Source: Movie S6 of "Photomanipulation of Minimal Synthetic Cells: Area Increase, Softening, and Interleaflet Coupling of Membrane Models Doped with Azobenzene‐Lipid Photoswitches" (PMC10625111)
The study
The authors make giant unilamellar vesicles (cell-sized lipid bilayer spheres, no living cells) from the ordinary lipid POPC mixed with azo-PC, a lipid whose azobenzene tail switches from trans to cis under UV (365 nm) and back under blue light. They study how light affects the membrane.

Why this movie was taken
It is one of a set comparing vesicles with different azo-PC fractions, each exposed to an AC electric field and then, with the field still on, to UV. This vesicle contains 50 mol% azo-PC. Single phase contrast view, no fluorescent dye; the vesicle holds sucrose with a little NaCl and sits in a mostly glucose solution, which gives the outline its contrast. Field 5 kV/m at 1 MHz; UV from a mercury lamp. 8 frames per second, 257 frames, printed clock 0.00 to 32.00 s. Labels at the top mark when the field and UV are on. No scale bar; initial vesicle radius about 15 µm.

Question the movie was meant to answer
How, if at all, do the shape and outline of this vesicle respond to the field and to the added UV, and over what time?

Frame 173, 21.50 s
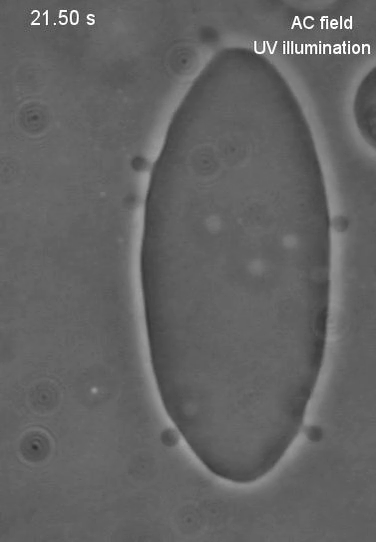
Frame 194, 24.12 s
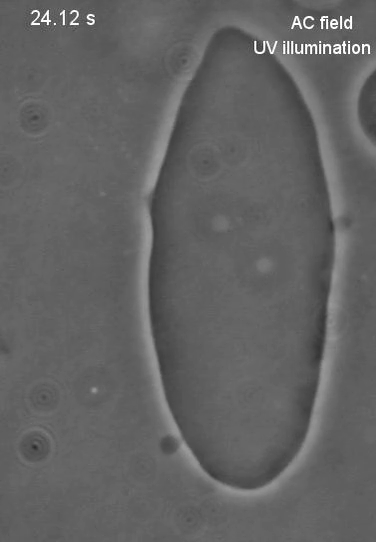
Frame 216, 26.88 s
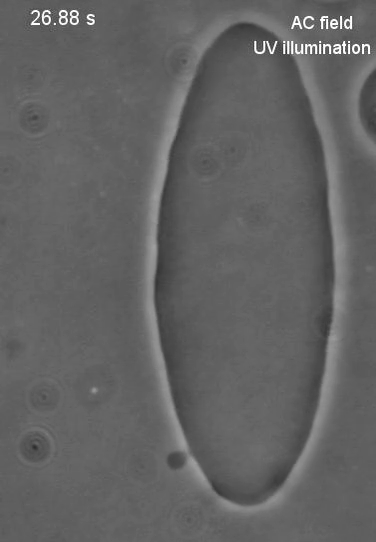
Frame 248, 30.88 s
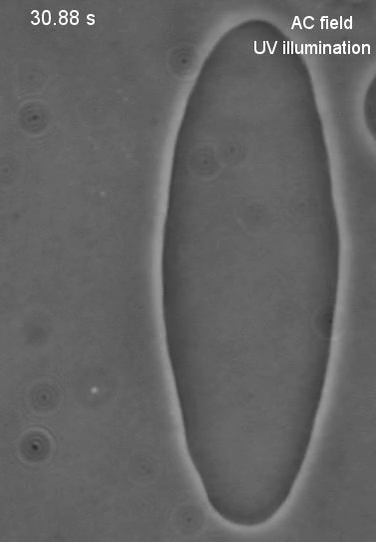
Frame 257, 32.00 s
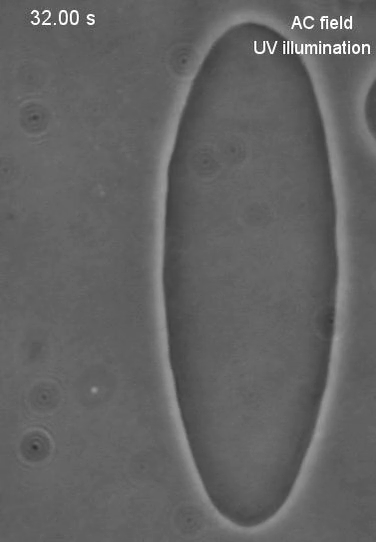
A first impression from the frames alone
Buds reopen over one to two seconds, far slower than viscous relaxation should allow, suggesting a slowly changing membrane parameter paces the neck. Frames: the lower-right bud goes from a drawn-out cone at 22.38 s to smooth rim at 24.12 s. The last bud is on a faint stalk at about 27.9 s, has a wide neck at 29.25 s, is a broad bump at 29.50 s and is gone by 30.25 s. The intermediate shapes persist for many frames. Inference: for a bud of about 1 µm radius in water, with a typical bending rigidity of 1e-20 to 1e-19 J, the viscous bending time is only about 0.01-0.1 s. Each opening therefore looks like a near-equilibrium path tracking a slow variable, such as leaflet area imbalance or spontaneous curvature, rather than a snap-open once a barrier is crossed. That differs from the barrier picture in note 10. Lipid flip-flop, slow photoequilibration of the two leaflets, or slow exchange through a narrow neck could supply the slow variable. The final step from wide neck to bump is faster, so an early slow stage and a late fast stage may coexist.

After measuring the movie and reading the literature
Some membrane buds reopen gradually, others quickly
Small buds thrown out by a light-switched lipid vesicle melt back gradually, three of seven followed taking over about a second and three others only about half a second, which ordinary viscous drag may explain without any hidden slow clock.

The test that would decide the mechanism, varying outside viscosity, UV dose and bud size, cannot be run on these files. What follows concerns timing only.

When UV switches half this vesicle's lipids to their bulky form, surplus membrane is thrown out as buds about 2 µm across. The first reader noted that three of them reopen gradually and argued that this is far slower than viscous drag allows, so some slowly changing membrane property must pace each neck.

For the three named buds the timing holds, 3 of 3. The last bud's neck widens from the optical floor of 0.6 µm to about 2.2 µm between frames 222 and 236 and the bump is gone by 241-243; the other two take about 1-1.5 s. It does not hold for buds in general. Of seven rim buds followed, three take clearly more than a second, one about a second, and three only about half a second, as quick as buds form. The early necks of the quick three are hidden, so theirs are lower limits. The movie contains cuts at 4.1 and 17.5 s, but none in these frames.

Gradual opening repeats in Movie S2 without an electric field, 3 of 3 in-focus buds, and is not an effect of slow filming there. Movies of pure POPC and 10 mol% vesicles show no buds in the frames viewed.

The inference fails at its premise. With the paper's rigidity, about 12 kBT, water drag on a 1 µm bud gives about 0.07 s, as the reader said. But the time grows with the cube of size, and for the flared cone several micrometres across it is 1-2 s; membrane viscosity was left out altogether. These are estimates. The paper itself attributes whole-vesicle responses of 0.3-0.5 s to hydrodynamics and membrane viscosity. Of the proposed clocks, flip-flop is put near an hour, and slow photochemistry fits poorly with the fast response at 10-25 mol%.

Some measurements go against my reading: the early neck is small enough that water drag alone is too fast, and similar buds on one vesicle differ two- to threefold. Leaflet slip as a pacing step therefore stays possible. Slow whole-vesicle change probably sets when buds open.

The source paper reports collective re-adsorption in 12-15 s. The nearest other paper, PMC6096984, reports slower re-adsorption than budding and gives neck theory. Only the per-bud timings are left as new.

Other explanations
SLOW VARIABLE PACES EACH NECK (first reader), about 0.2. For: gradual opening in 3 of 3 named buds and 3 of 3 Movie S2 buds; slow ones 3-5 times slower than formation; unequal times between buds. Against: 3 of 7 buds here take only about 0.5 s; no slow variable was measured. Flip-flop is put near an hour for azo-PC. Slow photoequilibration conflicts with 0.3-0.5 s responses at 10-25 mol%, though switching at 50 mol% was not measured separately. Leaflet mismatch relaxing by slip (seconds, inference) stays open.
FIELD TENSION PULLS EACH NECK OPEN, about 0.1 as sole cause: the paper says the field pulls buds back, but 3 of 3 Movie S2 buds reopen without a field. Movie S2 is somewhat slower, so tension may speed opening; bud size differs too.
SNAP-OPEN BLURRED BY 8 fps, below 0.05 for the resolved buds: excluded for the slow ones and for the Movie S2 top bud sampled every 60 ms. Not excluded for the first moments below optical resolution.
EDITING OR TIME BASE, about 0.05: one-frame jumps in aspect ratio at 4.00-4.12 s (1.11 to 1.40) and 17.38-17.50 s (1.72 to 2.00) are absent at those times in Fig. 2C. None lies within frames 173-243.

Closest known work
PMC10625111 (source, opened): same vesicle; collective re-adsorption in 12-15 s, attributed to the field; general response rates attributed to hydrodynamics and membrane viscosity. Left as new: only per-bud neck traces and the spread among buds.
PMC6096984 (opened) is the nearest other paper: F-azo vesicles; buds on thin necks re-adsorbed under blue light 'at a slower rate'; a morphology diagram with an open/closed neck line and a neck condition including leaflet area difference. It differs in a water-soluble switch and retraction on back-switching; no neck-width trace in passages read.
PMC9536078 (opened): reversible photolipid budding; no neck kinetics in passages read.
PMC9224789 (review): seen in search only.

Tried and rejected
The first outline fit gave nonsense widths and a RANSAC fit printed nothing; replaced by an iterative ellipse fit keeping 68-100% of edge points (62% at the rippled frame 103). Neck traces before frame 217 discarded as unresolved. Searches for fusion-neck timing and POPC surface viscosity gave no usable paper. My first report named the fifth movie as S7; it is S4, pure POPC. It also rested on three buds only; four more lowered the claim.

